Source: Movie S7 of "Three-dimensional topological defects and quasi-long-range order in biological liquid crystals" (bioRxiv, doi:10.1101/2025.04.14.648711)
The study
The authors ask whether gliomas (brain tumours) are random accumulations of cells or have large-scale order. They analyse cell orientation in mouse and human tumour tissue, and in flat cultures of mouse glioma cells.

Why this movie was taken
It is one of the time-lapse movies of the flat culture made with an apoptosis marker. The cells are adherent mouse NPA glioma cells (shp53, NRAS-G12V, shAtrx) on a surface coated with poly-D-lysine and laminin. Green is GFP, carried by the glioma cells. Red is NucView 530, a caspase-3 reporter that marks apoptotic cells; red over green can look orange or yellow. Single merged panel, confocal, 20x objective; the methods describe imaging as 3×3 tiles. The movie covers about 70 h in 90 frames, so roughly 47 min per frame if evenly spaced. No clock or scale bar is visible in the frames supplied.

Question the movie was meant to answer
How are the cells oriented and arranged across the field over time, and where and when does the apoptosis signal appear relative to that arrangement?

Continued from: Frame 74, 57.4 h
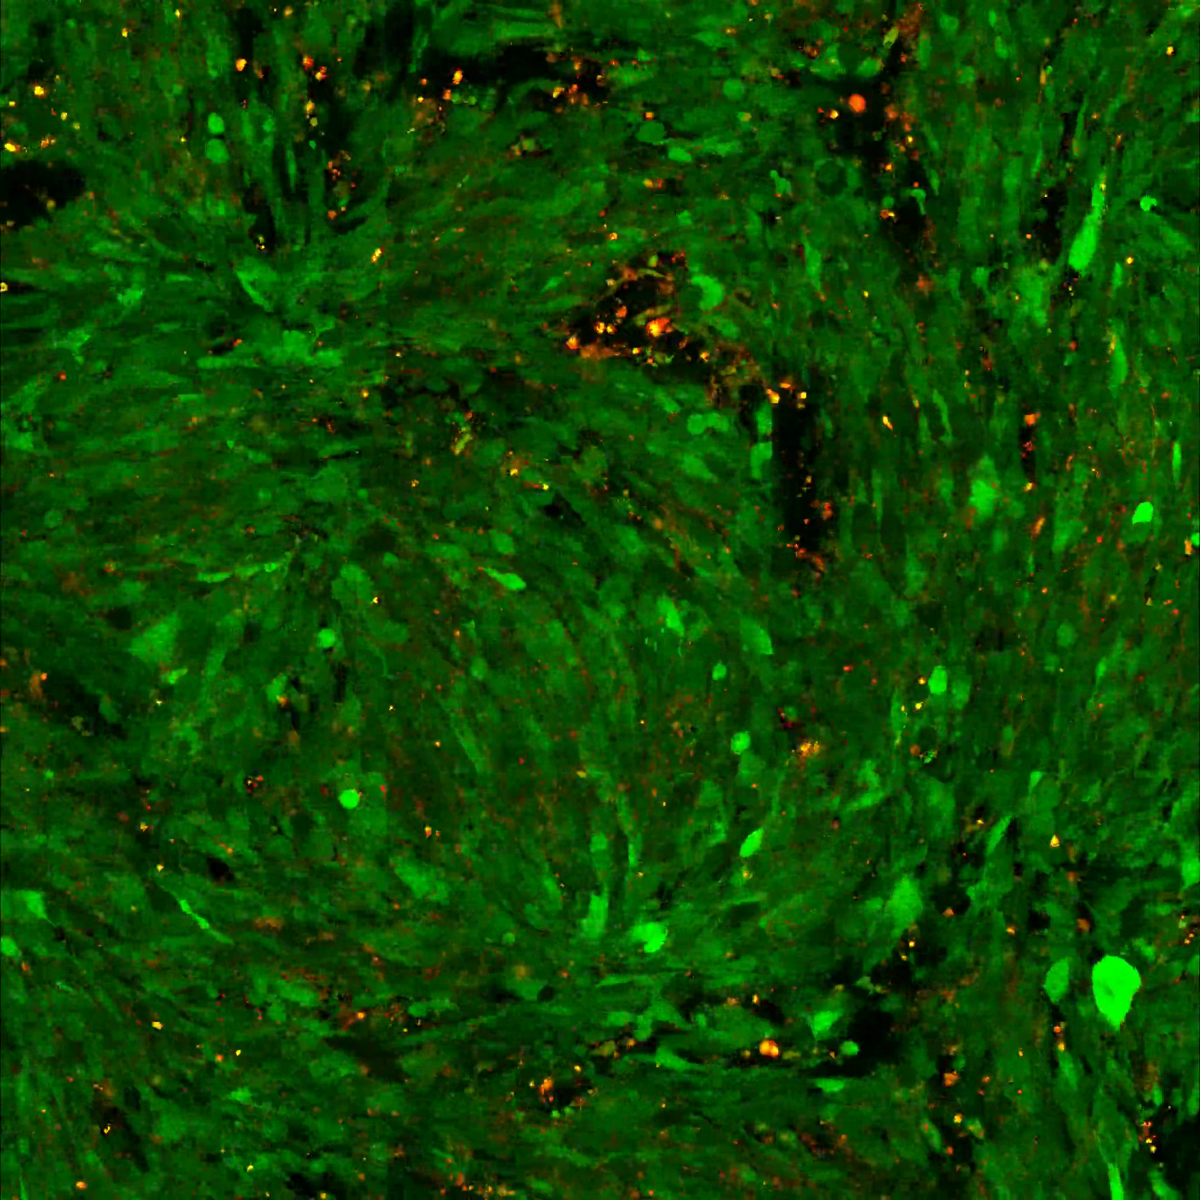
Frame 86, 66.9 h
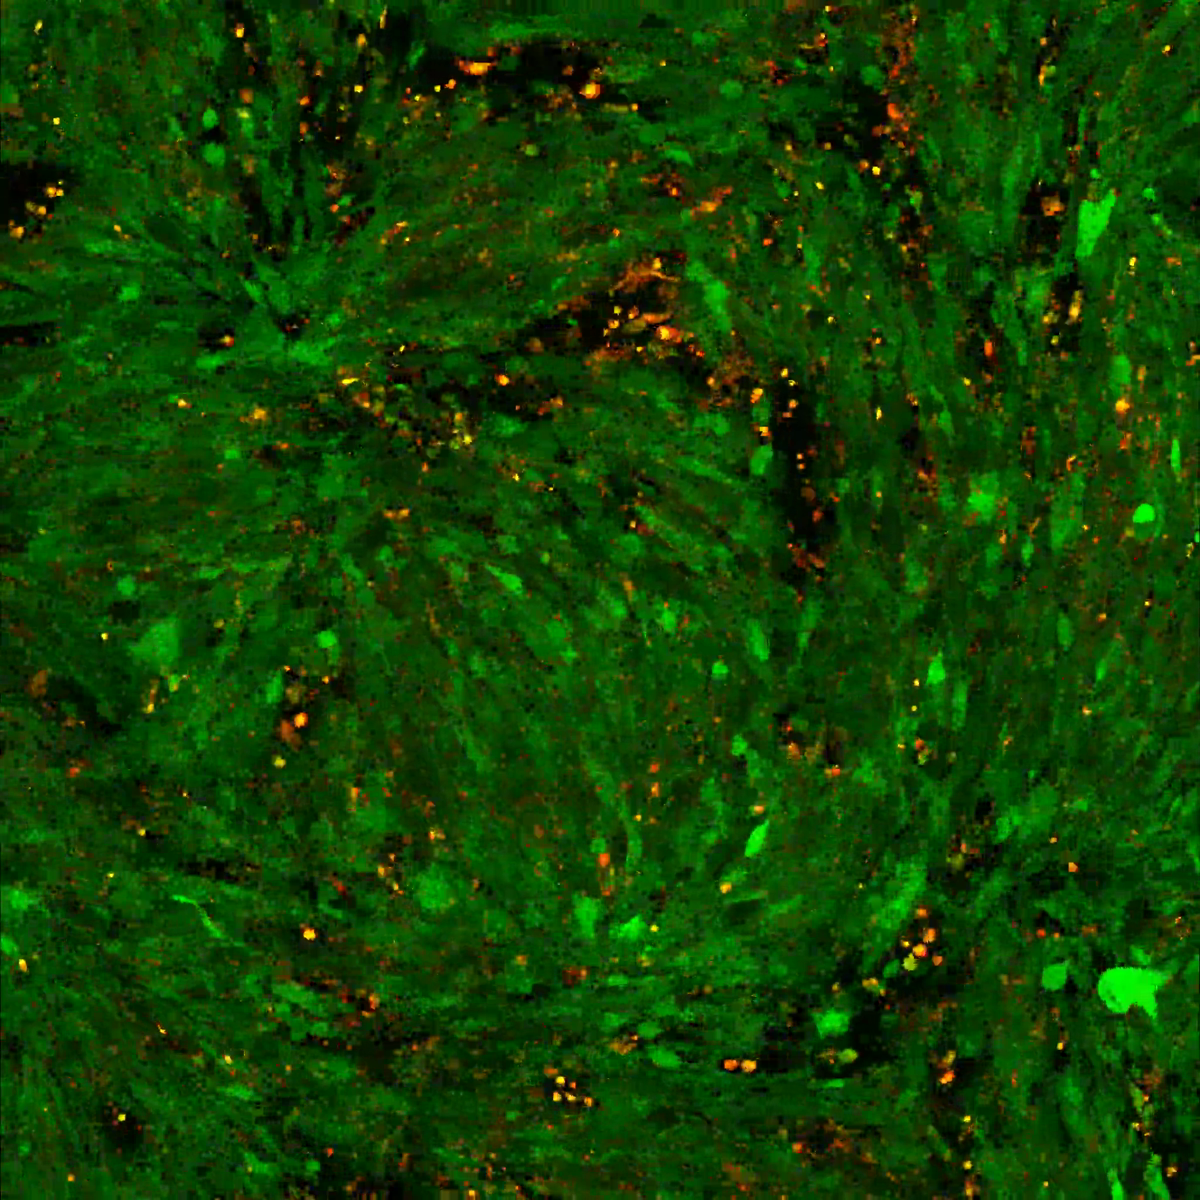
The openings around the whorl are joining into a broken rim of apoptosis, while NucView also rises elsewhere and the streams on either side keep their directions. From about 62 h, the NucView-filled gap in the arc extends along the whorl's upper cleft, nearly reaching the slit beside the vertical stream at its other end. The healing noted there at 57.4 h was therefore temporary. Probably dying cells weaken cohesion at this boundary and stream tension pulls it apart, though tension could instead detach cells that then die.

Beside the main junction, a few NucView spots at the cleft margin become a compact group of about five round bodies between 62.1 and 62.9 h. Several keep some GFP, suggesting recent apoptotic fragmentation of one or more cells, although debris may also collect there. The cleft itself narrows. The second fan's core opens a small hole from about 60 h, but its cells still radiate.

NucView signal also increases in small openings within the vertical stream, which is now labelled at least as densely as the whorl's surroundings; across the field bright spots rise by about a third. The large bright body stays round until about 62 h, then spreads into corners without clear NucView signal, again favouring re-adhesion over death.

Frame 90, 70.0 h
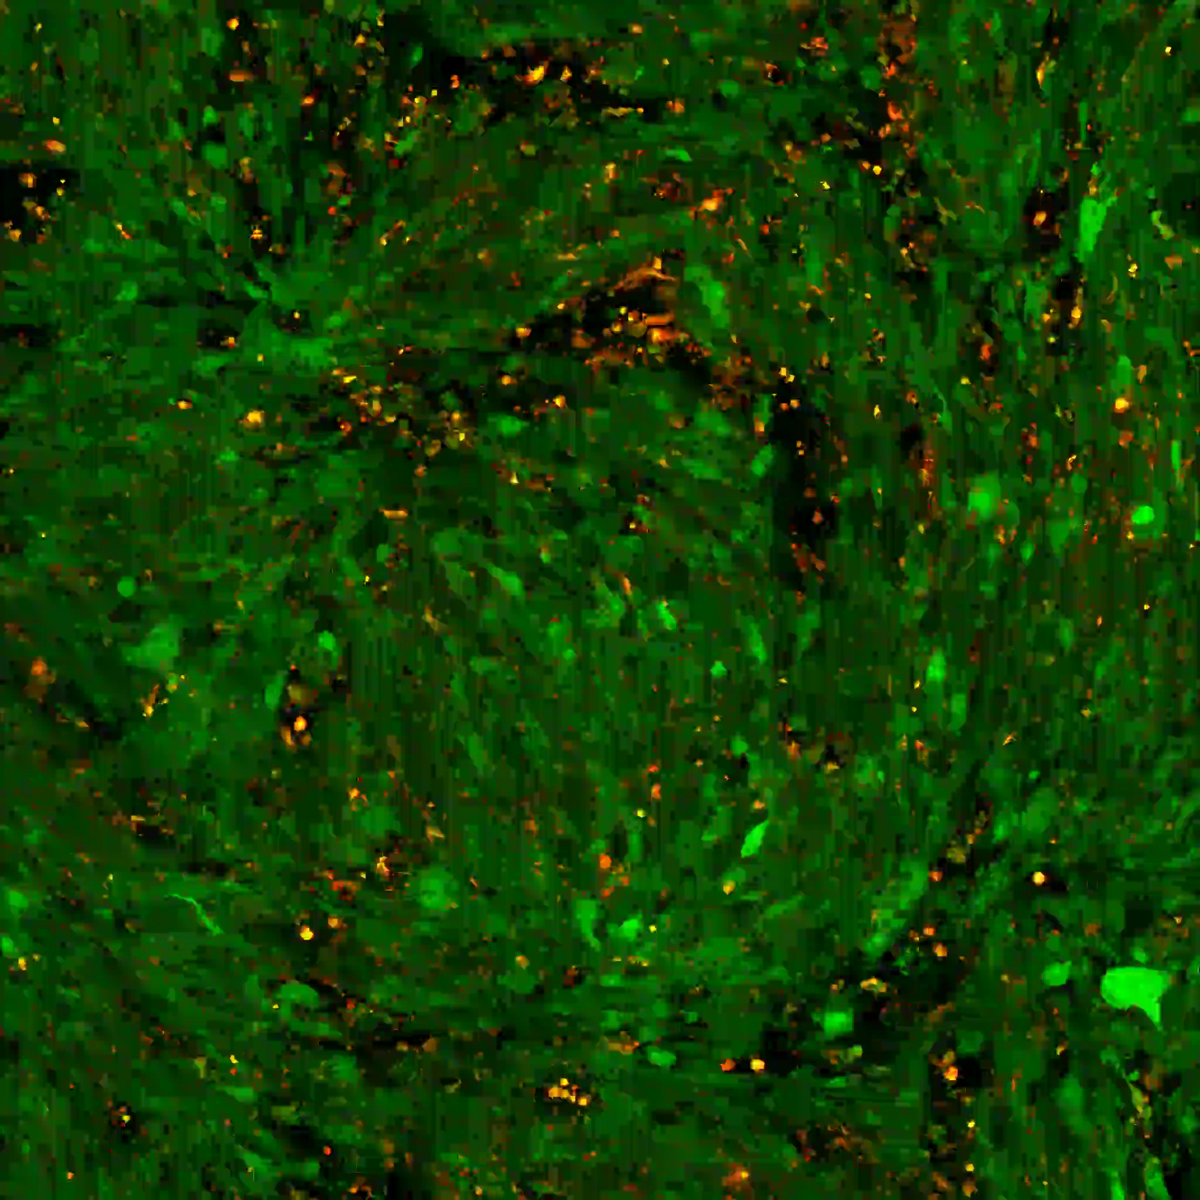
Apoptotic remnants are still being rearranged while the streams around them hold course, and the broken rim around the whorl persists without becoming one continuous tear. The NucView-filled gap in the arc and the slit beside the vertical stream barely change. Cells around the whorl keep their broad directions, and the second fan still radiates around its small core hole; compression blurs fine cell outlines, so this isn't loss of alignment.

Beside the main junction, the compact NucView group thins from about six bodies to a few by 68.4 h. Probably loose fragments drift away or are cleared, though compression may hide the fainter ones. Nearby, a small opening appears by 67.6 h. An intense NucView body that was already beside it at 66.9–68.4 h lies in it from 69.2 h, so it was probably carried in rather than newly formed there.

The large bright body remains spread and angular without clear NucView signal, supporting survival. Over 70 h, large-scale order outlasts local death, which is densest at gaps and stream boundaries but also rises within packed streams; cause and consequence remain unseparated.

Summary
Spindle-shaped NPA glioma cells grip the laminin, probably pull on one another through actomyosin, and align with crowded neighbours, building streams that meet in fans and bend around a central whorl. In a cell-based model of glioma, elongation alone increases stream formation (PMC7244185). This order was present at 0 h and sharpened by 15.7 h, as streams compacted. Cells then filled the free space: nearly empty area fell from about 24% at 15.7 h to 12% at 27.5 h and 3% at 40.1 h, probably by crawling, spreading and proliferation, though no division was confirmed. Cells moved less as the sheet filled. The fan-like junction loosened and reformed repeatedly, so neighbouring streams seem to maintain it rather than particular cells; local direction turned by a median of only about 13° over 67 h.

NucView 530 was almost absent at 0 h, became clearly more frequent by 12 h, and stayed steady from about 16 to 34 h. It then rose across the whole culture, with bright spots increasing about sixfold between 35 and 67 h. Signal was enriched in sparse areas but not confined to them. Openings around the whorl filled with labelled bodies by 40.1 h; neighbours closed some, but others persisted and formed a broken apoptotic rim by about 67 h. By 70 h labelled remnants were abundant, while the broad streams remained recognisable.

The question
Partly answered. The 0.0, 15.7, 27.5 and 40.1 h frames clearly show cells arranged in streams, fans and a whorl whose broad layout outlasts local rearrangement. Compression at 70.0 h hides fine orientation. Caspase-3 signal is nearly absent at first. From about 14 to 40 h it avoids the convergence points of the fans (comet-like, +1/2 sites), with about a third of the field's average spot density. It favours the sparser places where three streams meet (−1/2 sites), at about 1.7 times average and with less GFP, including the pocket below the main junction. A companion field shows the same three-way excess but no clear sparing of fans. The contrast fades after about 53 h, as signal spreads into packed streams and the rim around the whorl. With only a few such sites per field, the excess is suggestive. The movie can't establish whether death opens gaps or gaps promote death: labelled bodies preceded widening in the arc, whereas a slit in the vertical stream was open about 10 h before bright signal appeared in it. Lingering debris prevents counting deaths.

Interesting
1. Reversible rounding. The very bright cell or clump rounds and respreads repeatedly without clear NucView signal, and smaller cells do likewise. This suggests adhesion cycling rather than death. Its bright neighbour shows the contrast: it lost its GFP within 47 min at 40–41 h and left diffuse NucView in its place. Fairly confident; test with adhesion and F-actin reporters plus a mitotic marker.

2. Selective healing. Cells close the pit on the whorl's lower flank despite a dying body, yet the arc gap persists, as does the slit beside the vertical stream, whose width a tile seam makes uncertain. Local tension or lost matrix may prevent closure. The pattern is clear, the mechanism speculative; test with laser ablation across and along streams, traction microscopy, myosin inhibition and laminin staining.

3. Debris handling. One living cell curls around a NucView spot at 22 h, then elongates with the spot outside it, so uptake was not completed. The dark round space in the bright body near 37–41 h arose as its two processes closed together and opened again at its tip, which favours an enclosed space over a vacuole. Low confidence; test with confocal z-stacks, membrane and lysosome markers, dextran uptake and engulfment inhibitors.

